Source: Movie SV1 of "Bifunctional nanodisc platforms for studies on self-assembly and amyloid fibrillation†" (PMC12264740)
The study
The authors make nanodiscs, small pieces of lipid bilayer (DMPC:DMPG 4:1) held by a belt of either a polymer (PMA) or a peptide (4F). They test how each type affects the assembly of human amylin (hIAPP), using fluorescence, NMR, simulations and high-speed atomic force microscopy (HS-AFM). No cells are involved.

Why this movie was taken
By file order it belongs to the basic description of nanodiscs laid on a mica surface and imaged by HS-AFM without hIAPP. The belt is probably PMA, but 4F is possible, and the file itself has no sample label; that no hIAPP was added is also inferred from the file order. There is one panel and no fluorescent marker: the orange-brown scale is AFM topography, where brighter normally means higher (no height scale is given). The printed clock runs from 0.00 to 1347.75 s (about 22 min); many file frames are repeats. Scale bar 50 nm.

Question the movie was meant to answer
What do nanodiscs on mica look like under HS-AFM (shape, size, spacing), and do they change or move during imaging?

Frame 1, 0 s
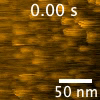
Nanodiscs are small patches of DMPC:DMPG bilayer, about 4-5 nm thick in other work, whose greasy rim is shielded from water by an amphipathic belt, here probably the PMA polymer, though the 4F peptide is possible. The belt keeps the patch from closing into a vesicle, yet such discs are not rigid: in solution, polymer and peptide discs can exchange lipids and merge when they collide. The anionic DMPG matters because positively charged hIAPP is drawn to such membranes. This movie, apparently without hIAPP, asks how the bare discs sit on mica and whether they hold their size and place, the baseline for any later effect on amyloid.

At the start, the discs seem already adsorbed as a scattered, uneven population. Raised patches roughly 10-25 nm across lie separately in places and crowd together in others, with the clearest ones at upper right. The largest could be single wide discs, touching neighbours or fused discs; one frame cannot separate these. Many patches have faint or ragged edges, so some discs are probably held loosely and shift under the tip, although line-by-line scan streaks blur their outlines too and make their true shape and width uncertain. No fibrils are evident.

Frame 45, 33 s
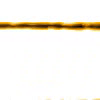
Before this frame the nanodiscs behave as discrete, mica-bound particles that keep their arrangement. From about 4 to 27 s they resolve into rounded discs roughly 10-15 nm wide, with some broader patches, though tip width enlarges them. Two close neighbours left of centre stay about 13 nm apart without visibly merging, and they move with an isolated disc at right by nearly the same amount, about 13 nm. Such shared motion is stage drift rather than lipid discs diffusing independently. Adsorption to mica probably suppresses the collisions that let discs fuse in solution. The faint, ragged outlines at 0 s therefore reflected poor tip tracking more than loosely held discs, although several patches still flicker.

At 33 s the height signal saturates across nearly the whole field within a few seconds, after a line-wise height step at 27 s. This is most likely lost tip-surface tracking, so it says nothing about whether the discs persist, fuse or detach.

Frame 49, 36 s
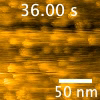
The nanodiscs have survived the interruption as separate bilayer patches. Within 3 s of the saturated scan, rounded discs about 10-15 nm wide are resolved again, including one standing alone at right, a cluster at left and a row of three near the centre spaced about 15 nm apart. Lipid that had spread into a continuous bilayer would be unlikely to divide back into belted discs so quickly, so their return supports the earlier reading of lost tip tracking.

The discs also return to the same arrangement: after a shared slide of only 3-4 nm, the overall pattern matches the one seen at 27 s. That argues strongly against wholesale detachment and rebinding, since adsorption to mica held most discs in place while the tip was off them; single discs under the streaks could still have changed. The central three look lower, but they lie in a scan-wide dark band, so this is not evidence of thinner bilayers. Broader patches of roughly 17-25 nm remain ambiguous between large, touching or fused discs, since streaks blur their edges.

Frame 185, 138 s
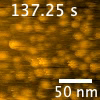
The nanodiscs keep their arrangement across these 100 s, behaving as separate bilayer patches held to mica rather than as diffusing, merging lipid. They pass a second and longer interruption: from 38 to 45 s four scans in a row are almost wholly saturated, yet by 47 s the same pattern of discs is back, shifted by only about 5 nm. The tip lost the surface; the lipid did not spread or leave. Later brightness swings and streaks, as at 76 s, likewise come and go without rearranging the discs.

The discs slide up and to the left together: a close pair, an elongated patch beside it and a disc farther right each move roughly 30 nm between 70 and 137 s with little change in spacing. This stage drift also carries two bright discs at the left edge out of view, so their loss is not desorption.

The close pair stays about 12 nm centre to centre without visibly fusing; the intact belts and adhesion to mica probably both prevent lipid mixing. The elongated patch, about 25 nm long, neither splits nor rounds up. A freely fused bilayer would tend to become round, so touching discs, or a fused disc pinned by mica, seem more likely.

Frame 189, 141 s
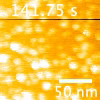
The nanodiscs stay put as separate bilayer patches over these 4.5 s, and the sudden overall rise in apparent height is not a change in the lipid. Background and discs brighten together while the discs shift by only a few nanometres, and a single dark scan line suggests that a brief tip-tracking fault rescaled the height display. Unlike at 33 s, the discs remain recognisable throughout.

The close pair remains about 12 nm centre to centre, still without visible fusion. The elongated patch now resolves into a taller rounded disc with a lower shoulder about 11 nm away, leading toward another disc. That tilts the earlier choice toward neighbouring discs in contact, rather than one fused bilayer, though a fused patch of uneven height is not excluded.

Discs also differ in apparent height within this scan. Variable lipid content or adsorption could contribute, but clipping and a background slope prevent measurement of bilayer thickness.

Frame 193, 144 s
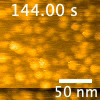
The nanodiscs keep their places as separate mica-bound bilayers while the apparent height falls back within about 2 s. Discs and background dim together, and a line-wise step near the bottom marks another offset in tip tracking. Lipid loss would not lower the mica as well, so this supports the earlier reading that the brightening was instrumental.

With the tops no longer clipped, the close pair shows two peaks still about 12 nm apart, stronger evidence against complete fusion, although contact or lipid exchange at their rims cannot be excluded. The taller disc and its shoulder also remain about 12 nm apart, again favouring neighbours in contact.

Several discs look broader and their tops speckled. Soft, slightly mobile bilayers could respond unevenly to tapping, but so many changing at once more probably reflects altered tip contact or feedback than discs taking up lipid. The pattern shifts by only about 2 nm.

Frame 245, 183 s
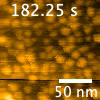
The nanodiscs remain a stable population of separate bilayers on mica over these 38 s, and their only clear movement is shared. The close pair, the two discs below it, the disc with a ragged edge to their right and the taller disc with its shoulder all shift about 20 nm up and to the left. At roughly 0.5 nm/s, this continues the earlier stage drift.

The pair still shows two peaks about 12 nm apart, without progressive merging. A broad patch at right now separates into two or three rounded parts at matching drift-corrected positions, so it was probably a group of crowded discs rather than one fused bilayer; splitting is less likely because its outline varies from scan to scan.

Speckling recurs on the same discs, especially the pair's right member, while overall height rises and falls. This weakens my suggestion of a general change in tip contact at 144 s; local feedback ringing on taller discs or soft, mobile lipid could contribute.

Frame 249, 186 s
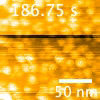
The nanodiscs remain separate bilayers held on mica through another jump in apparent height, which raises discs and background together and so is not lipid swelling. In the middle scan a dark band crosses the close pair. In the next scan both discs are back at nearly the same positions and still about 12 nm apart, so the band was lost tip tracking rather than removal of lipid.

Two stacked discs at upper right briefly look like one bar when their tops saturate, then show two peaks about 9 nm apart; clipping explains this better than fusion followed by splitting within seconds. The two discs below the pair also separate clearly, at about 9-10 nm, supporting crowding rather than fused bilayers. Discs beside the current band look joined or flattened, but there the shapes are unreliable. Most discs shift by no more than 2-3 nm, consistent with strong adsorption.

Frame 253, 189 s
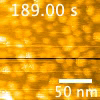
The nanodiscs come through this latest height jump unchanged, still separate bilayers on mica. Disc tops and background drop together between the two scans, so the loss of brightness is another tip-tracking offset, not lipid leaving. The discs that looked joined or flattened beside the previous dark band now appear as rounded patches 10-15 nm wide at nearly the same positions, which fits crowding better than a fused sheet that separated within 2 s. Some still touch, and lipid exchange at those contacts cannot be excluded.

The close pair keeps two peaks about 11-12 nm apart, though a new, thinner band cuts its lower edge. The two stacked discs at upper right are harder to tell apart at this low contrast, which is not evidence of fusion. Most discs shift upward together by only 2-4 nm.

Speckling fades on several discs at right but persists on the two below the pair, so tip contact and feedback probably contribute more than I allowed at 183 s.

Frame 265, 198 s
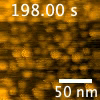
The nanodiscs stay separate bilayer patches on mica, and no disc clearly fuses, splits or detaches over these 9 s. The close pair, the isolated disc below it, and the taller disc with its left-hand neighbours all shift about 6-9 nm up and to the left. This is shared drift, perhaps slightly faster than before, while adsorption probably keeps the discs from diffusing individually. The pair keeps two peaks 12-14 nm apart, a difference too small to call separation.

Apparent height falls, rises and falls again along scan-line steps, so it still reports tip tracking rather than lipid. The darker background does help: both members of the pair, the taller disc and one to its left repeatedly stand above neighbours on the same scan lines. This suggests lasting differences between discs, perhaps in size, lipid content or adsorption. Speckling favours these taller discs, consistent with feedback ringing or soft lipid.

The two discs below the pair, clearly separate at 191 s, now blur, and a disc at lower right looks cut short beside a dark band; neither shows merging or loss.

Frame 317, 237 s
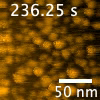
The nanodiscs remain separate bilayers on mica through another near-total loss of the height signal, and their main movement over these 38 s is again shared. At 200 s almost the whole scan saturates, but by 205 s the same arrangement is back, shifted about 15 nm, almost all of it to the left. The jump thus coincides with the tip losing the surface and carries every disc equally, which points to the stage or scanner rather than diffusing lipid. Drift then continues at roughly 0.7 nm/s, so the taller disc, its three close neighbours and the isolated disc to their left travel about 33-35 nm in all while keeping their spacing within 1-2 nm. Drift also carries the left member of the close pair out of view, so its absence is not desorption.

A partial saturation near 230 s likewise leaves the discs intact. A bar-like patch at right now shows two peaks about 11 nm apart as drift brings it fully into view, supporting neighbours in contact.

The taller disc's right-hand neighbour, faint at 198 s, now looks nearly as high, so the lasting height differences I suggested then are less secure; uneven tip tracking could explain some of them.

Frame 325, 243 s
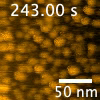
The nanodiscs persist as separate bilayer patches on mica through another swing in apparent height, with no clear fusion, splitting or detachment in under 7 s. Discs and background rise together and fall back along scan-line steps, again pointing to tip tracking rather than lipid uptake and loss. The central row of three discs and two well-separated discs below it shift mainly upward by 2-4 nm, so the shared drift continues at roughly 0.5 nm/s but has nearly lost its leftward component. Spacings within the row (about 14-15 and 18-20 nm) change by no more than about 2 nm, so adsorption probably still prevents individual diffusion.

Two discs just below the row appear as similar rounded patches about 12 nm apart while the height signal is raised, but the left one is faint before and after. Low or poorly tracked discs can therefore nearly vanish into the background, so dark gaps are not proof of bare mica. The row's right-hand disc stays prominent while its middle neighbour fades, leaving lasting height differences possible for only some discs.

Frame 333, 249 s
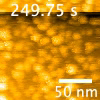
The nanodiscs remain separate bilayers on mica through a brief, partial saturation, with no clear fusion, splitting or detachment. At 247 s the height signal clips over the upper part of the scan while discs below a sharp line-wise step are still resolved, which supports lost tip tracking, not a spreading lipid sheet. Disc outlines even persist within the clipped area, and the central row of three is back in the next scan with spacings of about 14 and 19 nm, within 1 nm of before.

Shared drift regains its leftward component: the row and the tall disc at lower right move together by about 3-4 nm, mostly between 245 and 247 s. That small lurch points to the scanner, while adsorption probably keeps neighbours in register.

A faint disc right of the row now stands out as a rounded patch, again suggesting that dim discs persist. At upper right, one member of a touching pair looks flattened beside the dark band, where its shape is unreliable.

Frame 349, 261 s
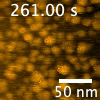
The nanodiscs remain separate bilayers on mica, and none clearly fuses, splits or detaches over these 11 s. The central row, the disc to its right and the tall disc at lower right all slide left by about 11-12 nm, mostly before 257 s, with almost no net upward movement. The row keeps its spacings of about 15 and 18 nm. Drift that changes direction yet carries distant discs equally fits the stage or scanner; adsorption probably keeps lipid patches from diffusing individually.

Apparent height falls across a single scan-line step at 252 s that cuts through the row. Its right-hand disc reappears whole in the next scan, so bilayer was not removed. Without clipping, the row's middle disc is repeatedly lower than both neighbours on nearly the same scan lines. That modestly strengthens the case for lasting differences in lipid content, size or adsorption, though imperfect tracking behind its taller neighbour could contribute.

The elongated patch above the row, about 18 nm long, neither divides nor rounds up, leaving touching or fused discs unresolved.

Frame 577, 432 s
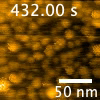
The nanodiscs remain a stable layer of separate bilayers on mica over these 171 s, and turnover of the visible population is drift rather than desorption or fresh binding. The tall disc formerly at lower right slides about 74 nm left and 33 nm up, mostly leftward until about 400 s, then mainly upward. The disc about 70 nm to its right, followed from 318 s, keeps that spacing within roughly 3 nm. Drift carries the central row out past the left edge and brings bright discs in from below.

Two rounded discs at right, followed from 318 s, stay about 17-18 nm apart without approaching or merging, so adsorption probably still blocks the collisions that allow fusion in solution.

The tall disc outranks its near neighbours throughout, which strengthens the case for lasting differences in size, lipid content or adsorption. The disc to its right, however, stands out until about 375 s and then resembles its neighbours; tip tracking is a likelier cause than lipid loss, but partial remodelling cannot be excluded.

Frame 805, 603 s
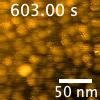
The nanodiscs remain separate bilayers on mica, with no clear fusion, splitting or detachment over 171 s. The most prominent disc slides about 40 nm left and 34 nm up, but between about 518 and 546 s it slips back down by 7 nm, and its neighbours do the same. From 518 s its three nearest resolved neighbours stay about 18, 22 and 30 nm away, within 2 nm, so this reversal is shared drift while adsorption probably holds each disc in place.

That disc stays rounded, about 18-20 nm wide, and taller than everything nearby through every brightness swing, the firmest sign yet of a lasting difference. It could be a larger or stacked disc, or a small vesicle without a complete belt. Its top is smooth while lower discs at right are speckled, so height alone does not explain speckling.

At upper right, discs form a curved chain that still resolves into rounded peaks, more like crowding than a fused ribbon.

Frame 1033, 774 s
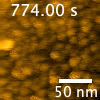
The nanodiscs remain separate bilayers pinned to mica, and none clearly fuses, splits or detaches over these 171 s. The tall disc moves about 27 nm left and 38 nm up, in an uneven rhythm: fast before 632 s, almost paused around 660-689 s, and mainly upward at the end. Its lower-right neighbour stays 17-19 nm away and its upper-right one 22-24 nm, so this is shared drift, which also carries its left neighbour out of view.

A pair of discs at lower left, resolved from about 689 s, keeps two peaks roughly 14 nm apart even where their rims seem to touch. Contact alone has therefore not led to visible fusion, probably because belts and adsorption limit lipid mixing.

The tall disc stays prominent without spreading or collapsing, though this does not exclude a small vesicle. Its late, bar-like shape appears as it reaches the scan edge, so lipid remodelling cannot be inferred. Its lower-right neighbour alternates between speckled and smoother, favouring variable tip contact over a fixed lipid texture.

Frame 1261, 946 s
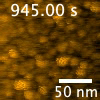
One loosely held particle breaks the pattern of nanodiscs pinned to mica. A smooth, bright, rounded body about 12 nm wide is resolved at 877 s, 16 nm to the left of a disc that lies 30 nm left of the big speckled disc. It looks cut short in the next scan, and by 882 s it has moved about 12 nm to sit above that disc. It is gone by 889 s. A bright smear nearby at 875 s is probably the same particle arriving. The discs beside it do not shift, so this is neither drift nor tip tracking. It is most likely a disc or small vesicle that touched down, hopped and left, or was pushed off by the tip; being smooth-topped does not identify it. It came and went without visibly adding lipid to its neighbour.

The other discs stay separate, and the central disc, the speckled disc and the lower-left pair slide together about 17-20 nm left and 22-25 nm up. Upward motion nearly stops from about 831 to 888 s, as expected of shared drift. It carries the very tall disc out past the left edge after 888 s, so that loss is not desorption.

The lower-left pair sometimes blurs together but is distinct again at about 15-16 nm, so contact still has not produced lasting fusion.

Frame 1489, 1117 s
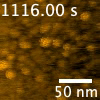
The nanodiscs remain separate bilayers on mica, and contact between neighbours still brings no lasting fusion. The speckled disc and its right-hand neighbour look joined into a short bar at 1031 s, yet two peaks are distinct by 1088 s and a dark gap lies between them by 1117 s, still about 17-18 nm apart. Crowded rims broadened by the tip explain this more simply than fusion followed by fission, though a brief lipid bridge cannot be excluded. The two discs to their lower right similarly blur, then resolve again at about 10-11 nm.

The right-hand neighbour becomes higher and more speckled over the same period. Altered tip contact is likelier than lipid uptake, since it does not clearly widen.

Discs about 70 nm apart shift together, roughly 25-27 nm left and 28-30 nm up, slipping back slightly near 1003 s before moving fastest until 1060 s. Drift therefore also accounts for the bright discs entering from the right.

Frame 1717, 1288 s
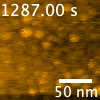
The nanodiscs that can still be followed keep their places as separate bilayers on mica, but the visible layer thins as the lower discs lose relief. Between about 1080 and 1210 s the low patches fade by roughly a quarter at matching drift-corrected places, while the taller ones lose only about a tenth. Much of the new sparseness therefore comes from low discs sinking into the background, besides drift onto other mica. A blunter tip or altered tapping force could do this; lipid loss, or material filling the gaps between discs, cannot be excluded.

Of the two discs at 10-11 nm, the lower stays distinct, while the upper one weakens after about 1260 s and is no longer resolved by 1280-1290 s. Until then it stays within about 2 nm of its place beside the big speckled disc, so fading rather than sliding or merging is what shows.

The speckled disc and its right-hand neighbour stay 17-19 nm apart. The neighbour's speckling fades without obvious shrinkage, supporting variable tip contact rather than lipid uptake at 1117 s. All followed discs shift about 24-28 nm left and 13-15 nm up, jumping upward together between 1145 and 1174 s, so this remains drift. The later overall brightening raises the background too, so it is not bilayer swelling.

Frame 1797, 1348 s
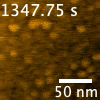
The nanodiscs finish the movie as separate bilayers on mica, without confirmed fusion, splitting or detachment in this minute. The big speckled disc keeps its left neighbour about 30-32 nm away and a disc far to its right about 72 nm away, while all shift roughly 10 nm right and 13 nm up. Rightward drift reverses the earlier trend, slipping back slightly after 1338 s, so the scanner rather than disc diffusion sets it.

The speckled disc's right-hand neighbour repeatedly fades and recovers in place, favouring variable tracking over lipid loss. In the final scan a raised strip joins their upper rims, yet both peaks remain about 19 nm apart. A lipid bridge is possible, but similar contact at 1031 s resolved again, and no later scan can test this one.

The upper disc lost from view by 1288 s shows only faintly, near its old place, around 1308-1322 s and is unresolved at the end, so its loss from mica is not established. At lower right, four rounded discs emerge as the background darkens; two were already present at matching spacing. Most adsorbed discs thus hold their place for the minutes each can be followed, although mica may suppress exchange possible in solution.

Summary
Nanodiscs are small DMPC:DMPG bilayers whose greasy rim is covered by a belt, here probably PMA. In solution, discs with another polymer belt (SMA) swap lipids through collisions [PMC5381093]; adsorption to mica probably limits such encounters. The discs are poorly resolved at 0 s, then appear from about 4 s as separate rounded patches. The same arrangement returns after the saturated scans at 31-34, 38-45 and 200 s and persists through the height swings near 141-144, 186, 230, 247 and 283 s. Discs and background change together in these swings, so they report tip tracking rather than lipid gain or loss.

Neighbours keep their spacing while whole groups move together, including a 15 nm lurch during the loss at 200 s, a reversal at 518-546 s and rightward drift at the end. This is stage or scanner drift, and it carries discs in and out of view. Several touching pairs blur and resolve again, as at 1031-1117 s. The clear exception is one particle that appears, hops and leaves at about 877-889 s. Late in the movie, mainly from about 1080 s, low discs lose relief while taller ones change less. No fusion or splitting is confirmed by 1348 s. No disc stays in view throughout, so stability is pieced together from overlapping tracks lasting minutes.

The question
The movie answers partly. Adsorbed nanodiscs are mostly rounded and about 10-15 nm wide, with some patches of 17-25 nm; tip broadening enlarges these widths. Spacing is irregular: some discs touch at 9-12 nm centre to centre, while others lie 20-30 nm or more apart. The scans at 144, 237, 603 and 1348 s show this best; 0 and 33 s are unreliable.

The discs move mainly by shared drift. After correcting for it, about 70-100% of low discs and 89-100% of taller ones are found in the same place 45-170 s later, against 29-45% of low discs expected by chance. Slides or shape changes below a few nanometres, and lipid exchange, would be missed. Whether the late fading reflects the tip or the lipid is not shown. Bilayer thickness cannot be read without a height scale. Belt type and absence of hIAPP are not shown.

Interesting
1. Neighbouring discs touch repeatedly without lasting fusion (689-946 and 1031-1117 s). Belt, charge repulsion from DMPG, or mica adhesion could be the barrier. I am fairly sure about absence of visible fusion, but not about its cause or about lipid exchange. FRET between separately labelled discs, in solution and on mica, with varied belt, DMPG and salt, would separate these.

2. One disc about 18-20 nm wide stays unusually tall from about 432 to 888 s. It could be a stacked disc, a lipid-rich disc or a small vesicle. Its greater height is fairly secure; its identity is a guess. Calibrated height profiles, cryo-EM and size-fractionated samples would test this.

3. One smooth particle about 12 nm wide is clear for five scans (877-886 s), moves about 12 nm beside a pinned disc and is gone by 889 s. The event is secure, because its neighbours hold still. It could be a disc or small vesicle sampling the surface from solution, or one knocked along by the tip; which is a guess. Counting such visits at several tapping forces and disc concentrations would separate these.

